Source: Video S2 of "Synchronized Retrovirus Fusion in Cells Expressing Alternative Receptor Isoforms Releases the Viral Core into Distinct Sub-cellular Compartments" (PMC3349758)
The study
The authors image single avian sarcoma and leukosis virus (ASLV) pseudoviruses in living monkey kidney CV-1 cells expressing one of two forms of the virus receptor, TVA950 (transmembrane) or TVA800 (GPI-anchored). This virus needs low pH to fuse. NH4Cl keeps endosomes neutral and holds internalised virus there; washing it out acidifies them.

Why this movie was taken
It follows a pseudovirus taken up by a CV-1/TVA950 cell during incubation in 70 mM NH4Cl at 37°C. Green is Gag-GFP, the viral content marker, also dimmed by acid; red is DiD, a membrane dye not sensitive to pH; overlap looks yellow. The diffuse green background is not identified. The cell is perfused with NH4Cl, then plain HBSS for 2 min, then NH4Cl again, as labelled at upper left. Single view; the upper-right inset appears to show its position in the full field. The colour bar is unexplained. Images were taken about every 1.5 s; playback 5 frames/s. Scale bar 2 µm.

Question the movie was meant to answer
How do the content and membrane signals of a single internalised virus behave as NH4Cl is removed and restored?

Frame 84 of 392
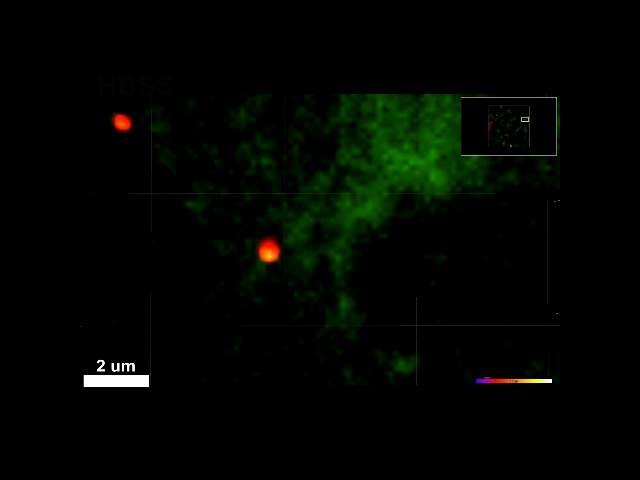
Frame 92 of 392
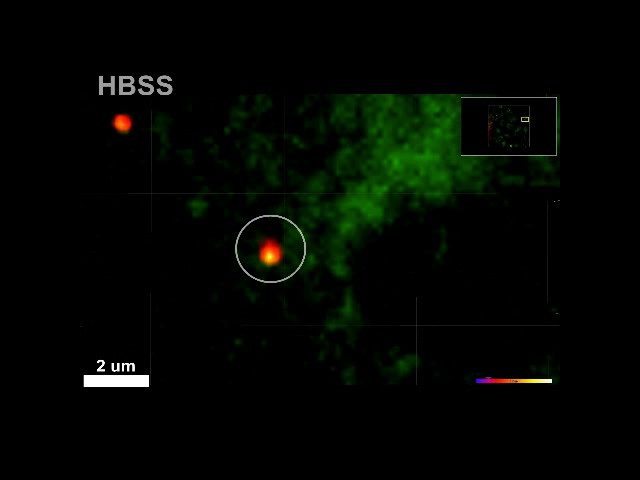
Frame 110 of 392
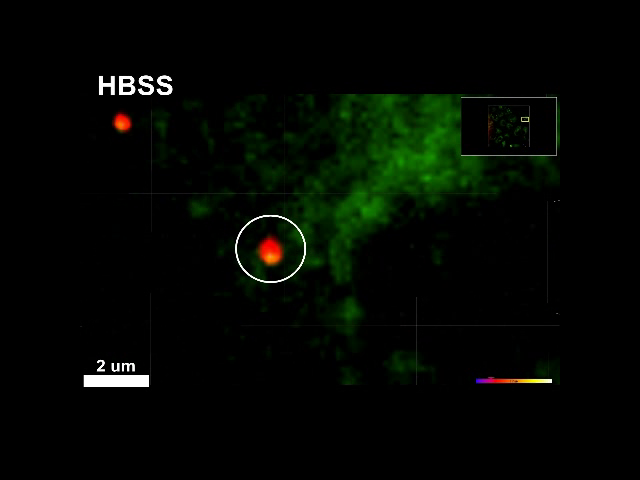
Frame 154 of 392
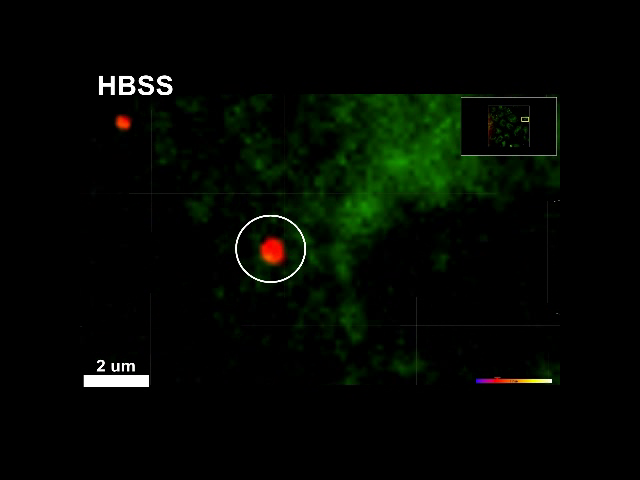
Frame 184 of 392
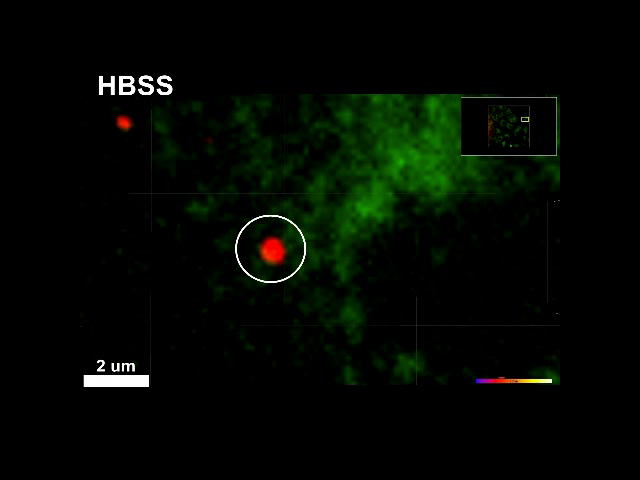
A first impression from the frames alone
Two viruses a few micrometres apart start dimming together in HBSS, but only one regains Gag-GFP in NH4Cl. Seen: both lose Gag-GFP within an image or two of each other at washout. When NH4Cl returns, the second virus regains Gag-GFP in one new image (frame 227) and keeps it, while the central virus stays essentially DiD-only to the end. The neighbour acts as an internal control that the solution reached the cell and GFP was not generally bleached. Inference: the central virus released its content through a fusion pore, while the neighbour was only acid-quenched. Similar early dimming with different fates suggests that primed Env number, final pH or commitment time limits fusion, rather than the onset of acidification.

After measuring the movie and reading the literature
Neighbouring viruses dim together; only one regains GFP
In this one pair of viruses about 4.5 µm apart, both lost their green content signal together on acidification but only one regained it after neutralisation, as expected if one had fused and the other had only been dimmed by acid, two outcomes the paper already reports.

The virus's green content marker dims in acid and also disappears if the virus fuses and empties. Restoring NH4Cl separates the two: a quenched virus lights up again, an emptied one does not. This movie holds one pair (n = 1), with no fusion inhibitor and no pH sensor, so fusion of a given particle is inferred.

The observation holds. With label pixels masked, both spots first drop at the same image, frame 77. Green over red, relative to each spot's baseline, falls in parallel to about half by frames 95-130, then the central spot goes lower (0.27 against 0.45 at 150-170), ending at 0.15 and 0.23. At frame 227 the neighbour jumps by 0.86 of baseline in one image (its largest other change is 0.57) and stays near 1. The central spot does not move and its DiD persists. Restricting the ratio to unclipped pixels gives the same contrast. Bleaching, failed perfusion or display scaling would not act oppositely on two spots of one frame.

Several measurements limit the reading. The neighbour loses over half its red, so its total green returns to only 58%, then 41%, of baseline: recovery is full as a ratio only, and partial release is not excluded. A search for a core leaving the central spot found nothing new, but the diffuse green is as bright as the recovered neighbour, so a dim core could be missed. In the no-release movie S1 the ratio also recovers incompletely (0.89, 0.25, 0.68). The other two movies show splitting instead, so the divergent pair repeats in 0 of 3.

That the central virus fused while the neighbour was quenched is the most likely reading, about 80%, and is what the paper reports. This is its full-release movie. Figure 1A shows both fates in one field, Figure 1B and 1D the traces, Figure S8C and S8D the same contrast in Rab5 endosomes, and Table 1 gives 18.6% full release and 48.4% no fusion in TVA950 cells. A mixed pair is expected.

The wider claim, that Env number, final pH or commitment time limits fusion, is untested here. The central decay is gradual, unlike the sharp TVA950 full-release traces in 1D and S8C, so its moment of release cannot be read. That ASLV fusion lags acidification is already published with a separate pH marker, half-times 2.2 and 3.2 minutes (PMC4065388).

Conclusion: a real local control, not mentioned in the passages read, but an ordinary instance of the paper's own result.

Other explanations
1. Neighbour partly released its content (about 12%). For: total GFP back to only 58% then 41%; 19.8% of TVA950 particles release partly. Against: DiD fell as much or more, starting in HBSS, and GFP/DiD returned to about 1, which fits focus drift or bleaching of the whole particle. Not separable here, as no z-series or raw data is available.
2. Central core detached and left (about 5%). Tested in a check: the strongest green blob elsewhere within 110 px sits mostly at a few recurring places in the diffuse green, several already present before washout, with no new spot. Against this exclusion: that background (maximum 36-47) is as strong as the recovered neighbour (42), so a dim core inside the diffuse green would be missed, and cores can travel about 11 µm, out of view.
3. Central virus still quenched (about 3%). For: no sensor on it. Against: the neighbour recovers in one image; average endosomal and intraviral traces recover at once (S2), but pHrodo endosomes recover over tens of seconds (S1C). No central recovery over more than 160 frames covers both.
4. Viral membrane lysed without fusion (about 3%). Against: GFP in a small endosome should reappear. A very large one could hide it.
5. Bleaching or focus loss of central GFP (about 2%). Against: its DiD persists and the neighbour's GFP returns.
6. Display or label artefact (under 2%). Against: masking, unclipped-pixel test and label-free frame 390 agree.

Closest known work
Nearest, opened: PMC3349758 (source). Same assay, both fates in one field (1A), as TVA950 traces (1B, 1D), and in Rab5 endosomes (S8C, S8D). Left as new: only that this unmentioned neighbour in video S2 is a local control, n = 1.
PMC4065388 (opened at passages): single ASLV with separate acidification and content markers; half-times from acidification to fusion 2.2 and 3.2 min; 30% (TVA800) and 20% (TVA950) of viruses in acidic endosomes fuse; authors suggest the lag is set by Env refolding after priming and low pH. It already holds the idea that acidification onset is not limiting. No NH4Cl pulse pair in the passages read.
PMC3024281 (opened at passages): lipid mixing precedes ASLV content release by about 1 min.
PMC3578201 (not opened; abstract opening): influenza fusion needs three or four neighbouring HA trimers; a lead on Env number only.
PMC3739801 (not opened): HIV-1 Gag-GFP release raises intraviral pH; related method.

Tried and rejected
First tracking missed the neighbour (wrong start); redone with label masking. Scale bar pixel count failed (0 px); the 199 px separation was converted by eye (about 85 px per 2 µm), about 4.5-4.7 µm. Timing release from the central decay: rejected, since quenching is mixed in and the spot is clipped. Detached-core search: no new spot, but limited by background. Growth of the central DiD area (474 to 611 px) not read as DiD dequenching, because 13-19% of its pixels are clipped. Diffuse green background rises and then drops at NH4Cl return (61 to 38; also lower in S1), opposite to the neighbour's GFP, so it does not make the recovery; its cause was not pursued.

